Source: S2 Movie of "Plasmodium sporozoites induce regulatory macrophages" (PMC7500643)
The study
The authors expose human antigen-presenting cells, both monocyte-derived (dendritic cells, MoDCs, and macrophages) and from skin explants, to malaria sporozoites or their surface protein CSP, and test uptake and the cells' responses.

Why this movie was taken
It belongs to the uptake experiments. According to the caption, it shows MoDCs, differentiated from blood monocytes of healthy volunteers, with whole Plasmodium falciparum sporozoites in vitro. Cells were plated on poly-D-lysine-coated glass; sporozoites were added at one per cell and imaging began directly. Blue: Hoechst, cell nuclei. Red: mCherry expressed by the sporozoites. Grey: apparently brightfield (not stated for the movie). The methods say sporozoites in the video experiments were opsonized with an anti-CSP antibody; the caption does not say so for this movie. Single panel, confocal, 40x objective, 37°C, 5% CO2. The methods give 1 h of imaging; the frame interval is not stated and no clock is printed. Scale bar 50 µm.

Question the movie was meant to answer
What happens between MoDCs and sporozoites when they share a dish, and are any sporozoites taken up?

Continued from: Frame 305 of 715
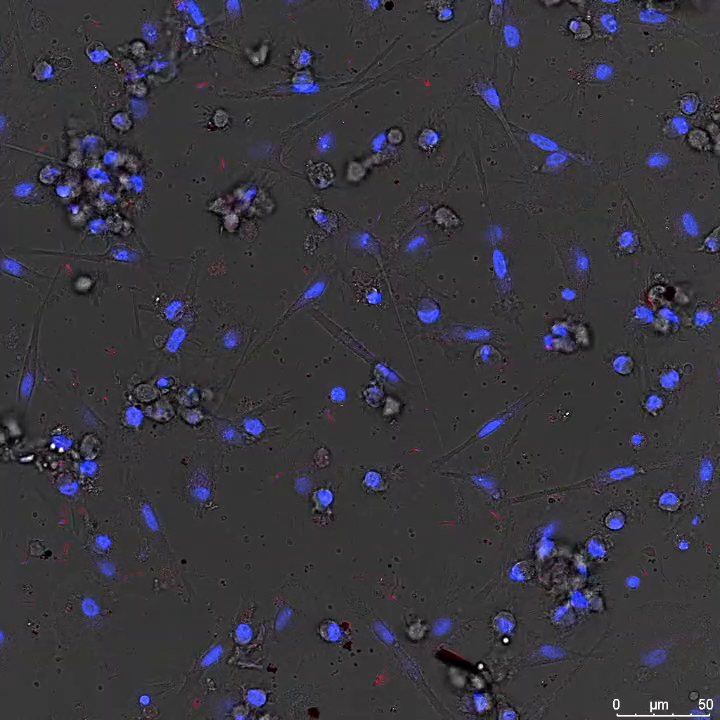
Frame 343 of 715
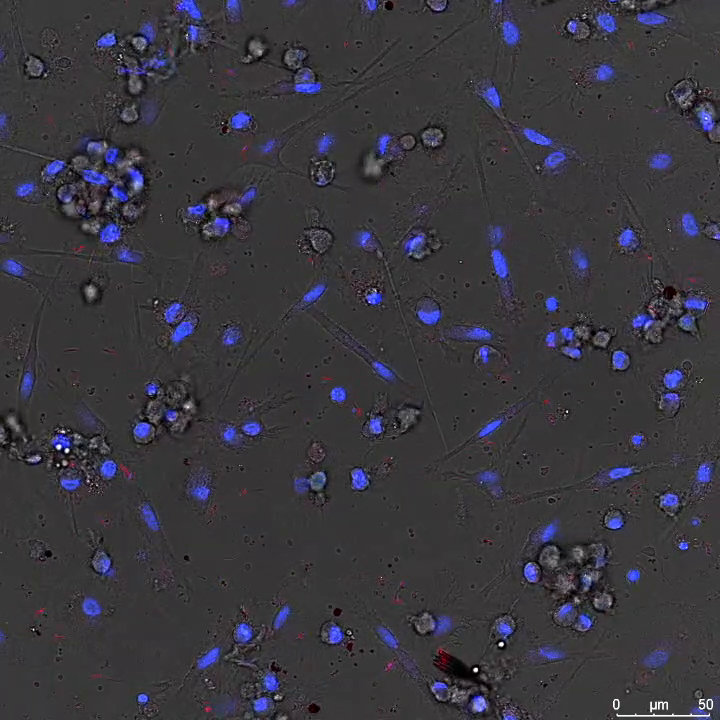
The captured parasite stays with its MoDC while that cell's neighbours come and go. The cluster right of centre opens into a looser chain, yet the compact mCherry spot remains bright and within about 5 µm of the same nucleus throughout. Holding that outlasts the reshuffling means the spot belongs to one cell rather than to the crevice between cells, but surface attachment and internalization still look alike here.

The MoDCs keep alternating between gripping the glass and stacking on one another, and one move brings a MoDC close to a parasite without visible capture. Near the centre, a MoDC beside a spindle cell's nucleus leaves it, crawling about 18 µm with its neighbour, while a mCherry sliver comes to lie just off its edge. Its path there is not continuous, so drift, gliding or settling could have brought it.

Left of centre, a row of MoDCs packs into a ball, probably by contractile crawling over each other. Above it, one MoDC rounds up and loses its nucleus from focus, while a spiky cell elsewhere shifts about 11 µm and reveals its nucleus, as if reattaching. The parasite below the spindle cell's tail stays local, which still fits tethered flexing or circling.

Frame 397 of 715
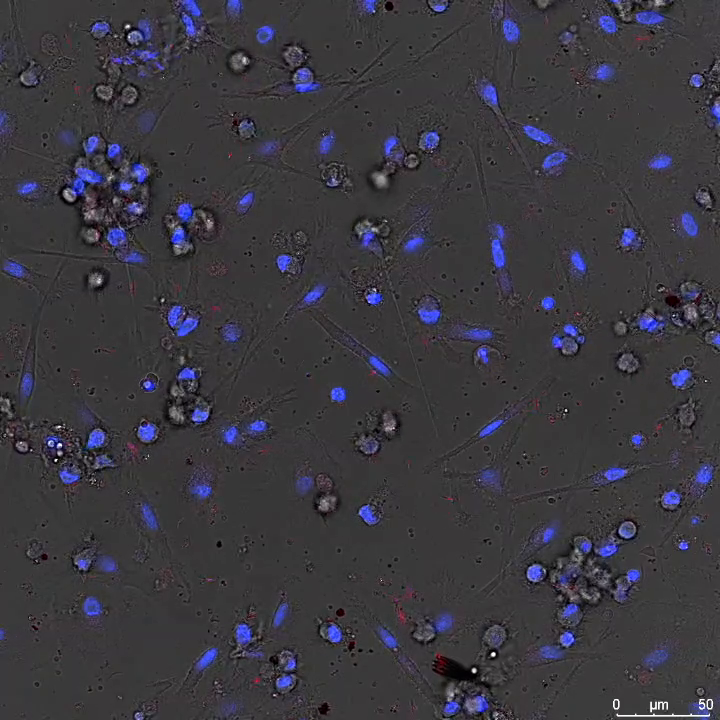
Free parasites are gathering into a clump, while the MoDC right of centre keeps its captured one. Low in the field, a mCherry sliver travels about 25 µm along a spindle cell and meets another, and the two merge into a larger tangle just off a rounded MoDC. They may stick through shed surface protein, or be cross-linked if anti-CSP is present. Beside the left-edge cluster, another mCherry-positive form repeatedly bends and turns near one spot, reorienting much more than signals stuck to the glass, so it is probably active and partly attached. Neither is taken.

In the cluster right of centre, which has drawn into a knot again, the compact mCherry spot stays at the edge of the same nucleus and only dims at the end as a rounded cell settles over it. The sliver near the central MoDC pair is gone without visible engulfment.

MoDC traffic continues. The ball left of centre stretches into a column as cells climb out along its upper side, leaving two nucleated cells apart. Above it, a MoDC lingers by a speckled body, then crawls about 20 µm away as its nucleus enters focus, consistent with spreading onto the glass. A neighbouring group shifts about 25 µm between spindle cells.

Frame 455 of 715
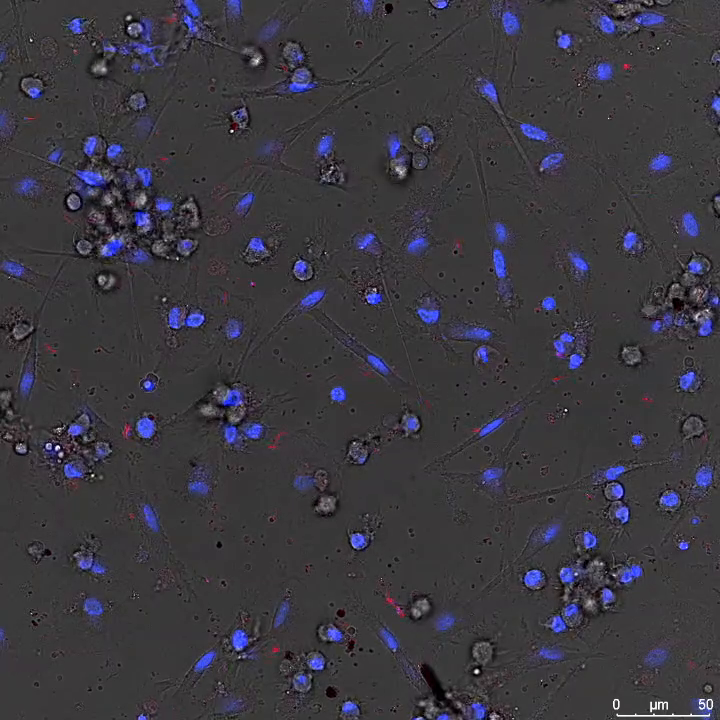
A MoDC touches the parasite tangle and lets it go. Low in the field, the tangle condenses as the neighbouring MoDC shifts about 13 µm toward it; around frames 431–437 the cell's edge meets one end of the tangle, then a gap opens again. No part of the tangle is drawn in, so contact does not guarantee capture, perhaps because so large a target is hard to enclose.

Right of centre, the captured mCherry spot is hidden for a few frames while a neighbour lies over it and then shines again at the edge of the same nucleus, still held. The turning form at the left persists next to a rounded MoDC without visible uptake. Parts of these mCherry forms seem to carry Hoechst, possibly parasite DNA, so overlap with Hoechst need not mean a host nucleus.

The MoDCs gather into bigger assemblies in some places and disperse in others, as expected if renewable cell-cell adhesion competes with crawling traction. The small group beside the upper-left cluster is absorbed into it, while the column left of centre contracts and moves about 20 µm to pack against a nucleated pair. Near the centre, one MoDC leaves a spindle cell and crawls steadily about 40 µm. Below it, a raised pair separates and shows both nuclei, which fits reattachment to the glass.

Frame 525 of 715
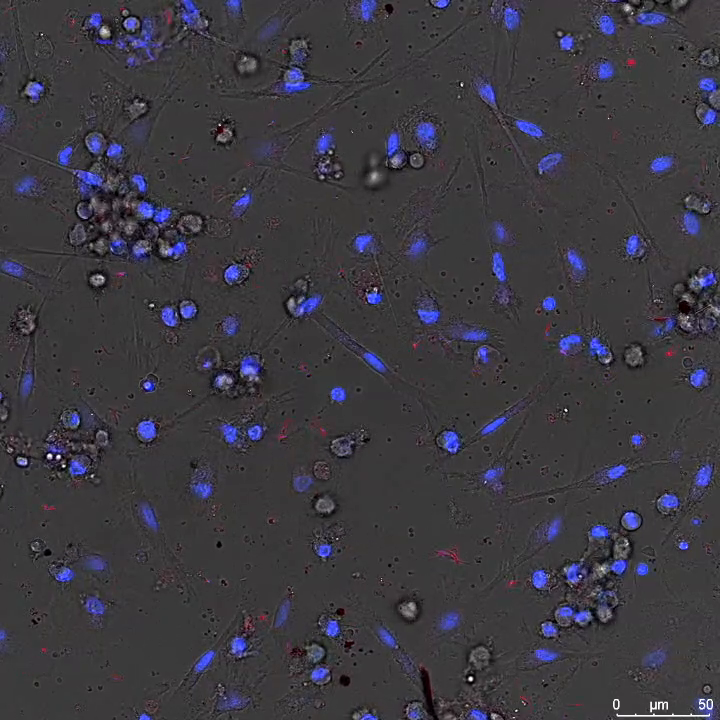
The low tangle is leaving its neighbouring MoDC rather than being captured: it travels steadily about 35 µm away and fans out into several slivers, while that MoDC shifts only about 7 µm. The parasites are probably stuck to one another, not held by the cell.

The tangle is probably being carried. Another sliver covers about 45 µm and comes within about 15 µm of a MoDC at the edge of the lower-right cluster; it, one near the right-hand cluster and most other free slivers head broadly the same way as the tangle, whereas the MoDCs crawl in all directions. Specks without mCherry share that heading, so slow medium flow explains it. If the frames span 1 h, the tangle averages about 0.1 µm/s, well below the roughly 2 µm/s median measured for gliding on glass (PMC9561690). In that work, anti-CSP antibodies left most sporozoites floating or stationary, which would fit if these were opsonized.

Right of centre, the captured mCherry spot stays beside its nucleus as the MoDC spreads on the glass, so one parasite at least is retained against this flow. The turning form at the left has moved about 18 µm from its MoDC, with no engulfment seen. MoDCs keep patrolling: one crawls about 23 µm to a spindle cell's tip, and two stacked cells leave another to join the lower-right cluster.

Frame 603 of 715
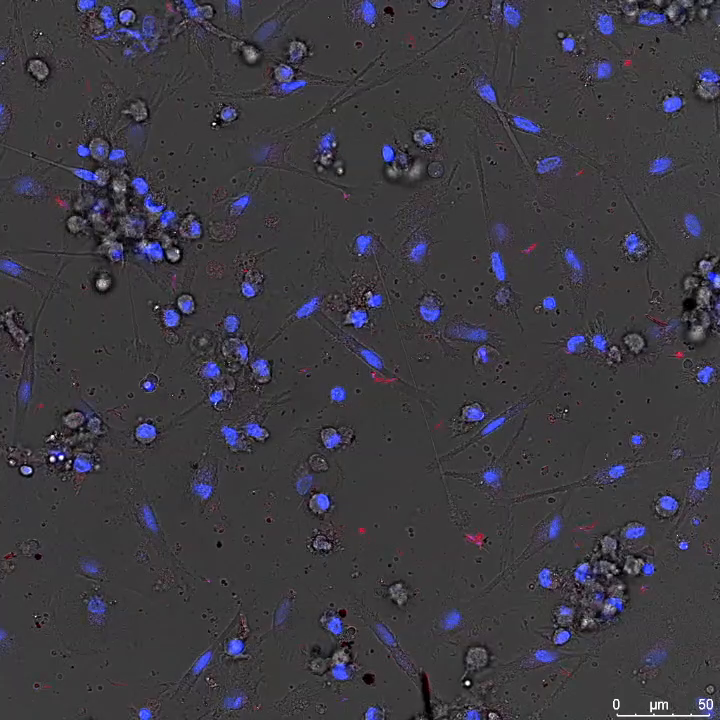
Sporozoites are now being held at host surfaces of more than one kind. Slivers from open space near the centre move up past a small nucleated cell, turn toward a spindle cell and then almost stop, lying along its lower flank; adhesion probably halted them, and no engulfment is shown. Right of centre, the MoDC that captured a mCherry spot still has it at its nucleus's edge as it flattens and spreads long spikes. Near the upper-left cluster another MoDC keeps a compact mCherry spot among its spiky veils while its nucleus shifts about 13 µm, a second candidate for adhesive capture by a MoDC.

Free parasites share a broadly similar heading: the low tangle condenses and shifts about 17 µm before sticking, and a sliver slides nearly 30 µm beneath the upper-left cluster without being held. Drift in the medium therefore delivers parasites, and adhesion decides which stay.

The MoDCs meanwhile trade stacking for spreading. A raised cell leaves the other end of that spindle cell, crawls about 30 µm to the speckled MoDC and reveals its nucleus on the way. The group left of centre opens into separate, nucleated cells, as expected when weak cell-cell adhesion yields to grip on the glass.

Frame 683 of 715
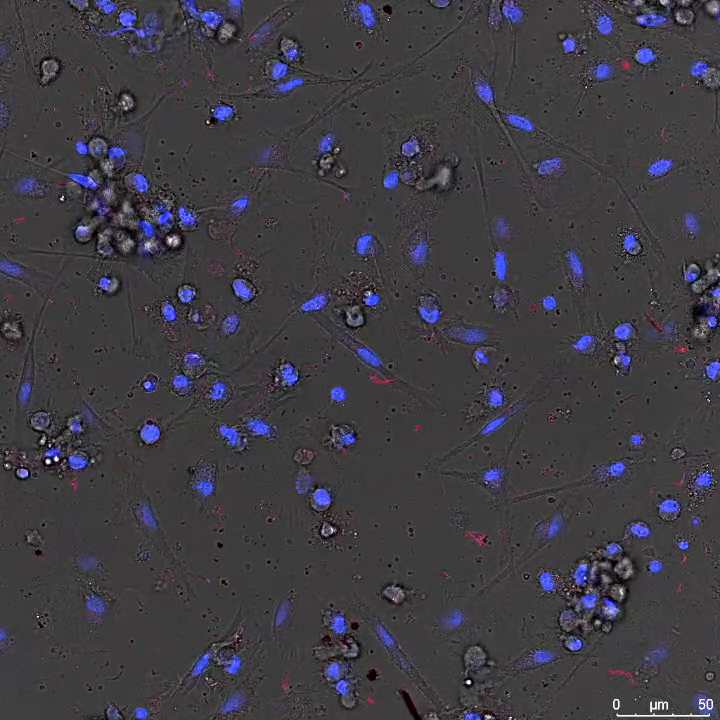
A sporozoite has moved on after lingering within reach of a MoDC. Below the upper-left cluster, the sliver stays for about half the interval near a stacked MoDC pair, coming almost to the upper cell's rim. It then leaves up and to the side, covering roughly 40 µm and changing shape and curvature, while the pair barely moves and does not pursue it. Most other free slivers travel the same way over the same interval, whereas the tangle and the parasites along the spindle cell's flank stay put because they are attached. Release into the current therefore explains the trip best, with an average of about 0.2 µm/s if the frames span 1 h; its flexing may still be motor-driven.

The two MoDC holds continue. Right of centre, the mCherry spot now lies at one end of its elongating MoDC, at the base of a tuft of long spikes, and the spot near the upper-left cluster stays among its cell's veils for most of the interval. Neither shows a closed compartment, so surface holding and uptake remain indistinguishable.

The MoDCs still alternate states: a raised cell below the upper-left cluster reveals its nucleus and spreads spikes, while one beside the central speckled body rounds up. Left of centre, one crawls about 24 µm as its loose group spreads further.

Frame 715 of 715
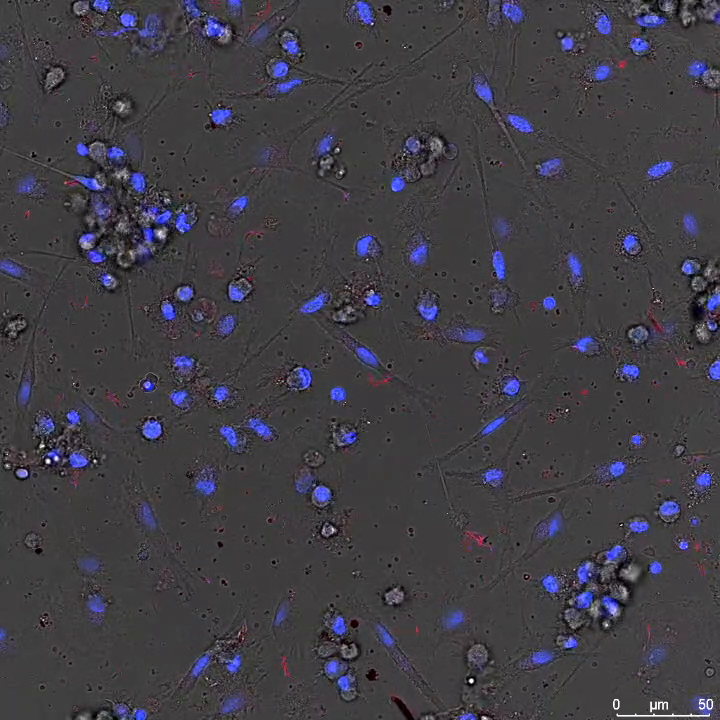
The movie ends with one MoDC still holding the parasite signal it met early on. Right of centre, the compact mCherry spot sits at one end of the elongated cell, within about 5 µm of the nucleus and at the base of its long spikes, as it has since coming back into view. This is lasting capture, but with one plane it could be outside, in a pocket or fully internalized.

Free sporozoites remain active between cells. The parasite below the upper-left cluster has nearly stopped travelling and now turns and flexes, opening into a broad arc and then flattening within about 10–15 µm of where it was. Motor-driven turning while partly attached would explain this, though slow drift and focus could alter its apparent path and shape. The low tangle and the parasites along the spindle cell's flank hold position. New mCherry slivers border an elongated nucleus at that cluster's edge and a MoDC near the right-hand cluster, too late to follow to an outcome.

MoDC adhesion remains reversible: one cell below the upper-left cluster rounds up, loses its nucleus from focus, then shows it again, while a stacked pair near the right-hand cluster separates.

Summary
MoDCs patrol with actin-rich protrusions and weak, renewable adhesions, packing, splitting and switching between stacking and spreading on glass throughout, while mCherry sporozoites settle and drift between them. No clock is shown; if 715 frames span 1 h, each lasts about 5 s. A MoDC in a small chain kept a sliver at its rim until about frame 73 (~6 min). Around frame 91 (~8 min) a lobed MoDC closed on a compact mCherry spot. The spot stayed at its rim to frame 177, was out of sight within a cell cluster at frames 181–261, then lay beside the same nucleus from frame 263 (~22 min) almost continuously to the end. At frames 167–181 (~14–15 min) a spindle cell pressed onto the parasite beside it, and the mCherry vanished. Visible parasites increased roughly threefold, mostly before frame 300. Two slivers merged into a tangle beside a MoDC by frame 397 (~33 min); that MoDC touched it around frame 435 and parted, and the tangle drifted off and stuck. By about frame 590 (~50 min) slivers had stuck along a spindle cell. Most long trips share one heading: 67 of 99 parasite movements over 8 µm fell in the same quarter of directions, as did 40 of 62 straight-moving specks without mCherry, against 115 of 418 MoDC movements. Slow medium flow is the main carrier; local turning and flexing may be motor-driven.

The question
The movie answers partly. Encounters are frequent, made by MoDC patrol and by parasites being carried in, and most end without retention. At least one MoDC captures an mCherry signal and keeps it: from frame 263 to 715 (~38 min) within about 5 µm of one nucleus, and probably since frame 91 (~52 min). A second MoDC keeps a spot among its veils from about frame 511 to 671. The most uptake-like event is in the spindle cell: a bright rim forms against the parasite, that end of the cell rounds over it, and its mCherry disappears in about 30 s. None is proven uptake, because one plane cannot separate parasites above, below or inside cells, lysis could also end the signal, and the spindle cell's lineage is unknown. The long-held spot is compact and carries Hoechst, so it may be a rounded, perhaps dead, parasite. A low yield is not surprising: in another study, sporozoite uptake by monocyte-derived macrophages was about 4–8% after 1 h at one parasite per cell (PMC11027264).

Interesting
1. Parasites drift more than they glide. Their trips, at up to about 0.2 µm/s, follow the inert specks, whereas median gliding on glass is about 2 µm/s (PMC9561690). There, anti-CSP antibodies left most sporozoites floating or stationary, so opsonization could explain it. I am fairly sure of the flow, less of its cause; fast circling could escape this sampling. Compare no antibody, Fab and whole IgG with faster imaging and no flow.

2. Spindle cells hold parasites and may engulf one. Slivers stay along one flank at frames 603–715, and another spindle cell covers its parasite around frame 179. Confidence is good for retention, low for engulfment and identity. Stain lineage markers and use inside/outside CSP staining with z-stacks.

3. Capture is rare and selective. One MoDC holds a spot for most of the movie while others touch slivers or a tangle and leave. MoDCs also tow inert debris, and speckled bodies carry faint red-channel signal from frame 1, so co-movement alone is not recognition. Tangles may be too large to engulf. Test beads, parasite-free MoDCs and cytochalasin D, which blocks actin in both partners.

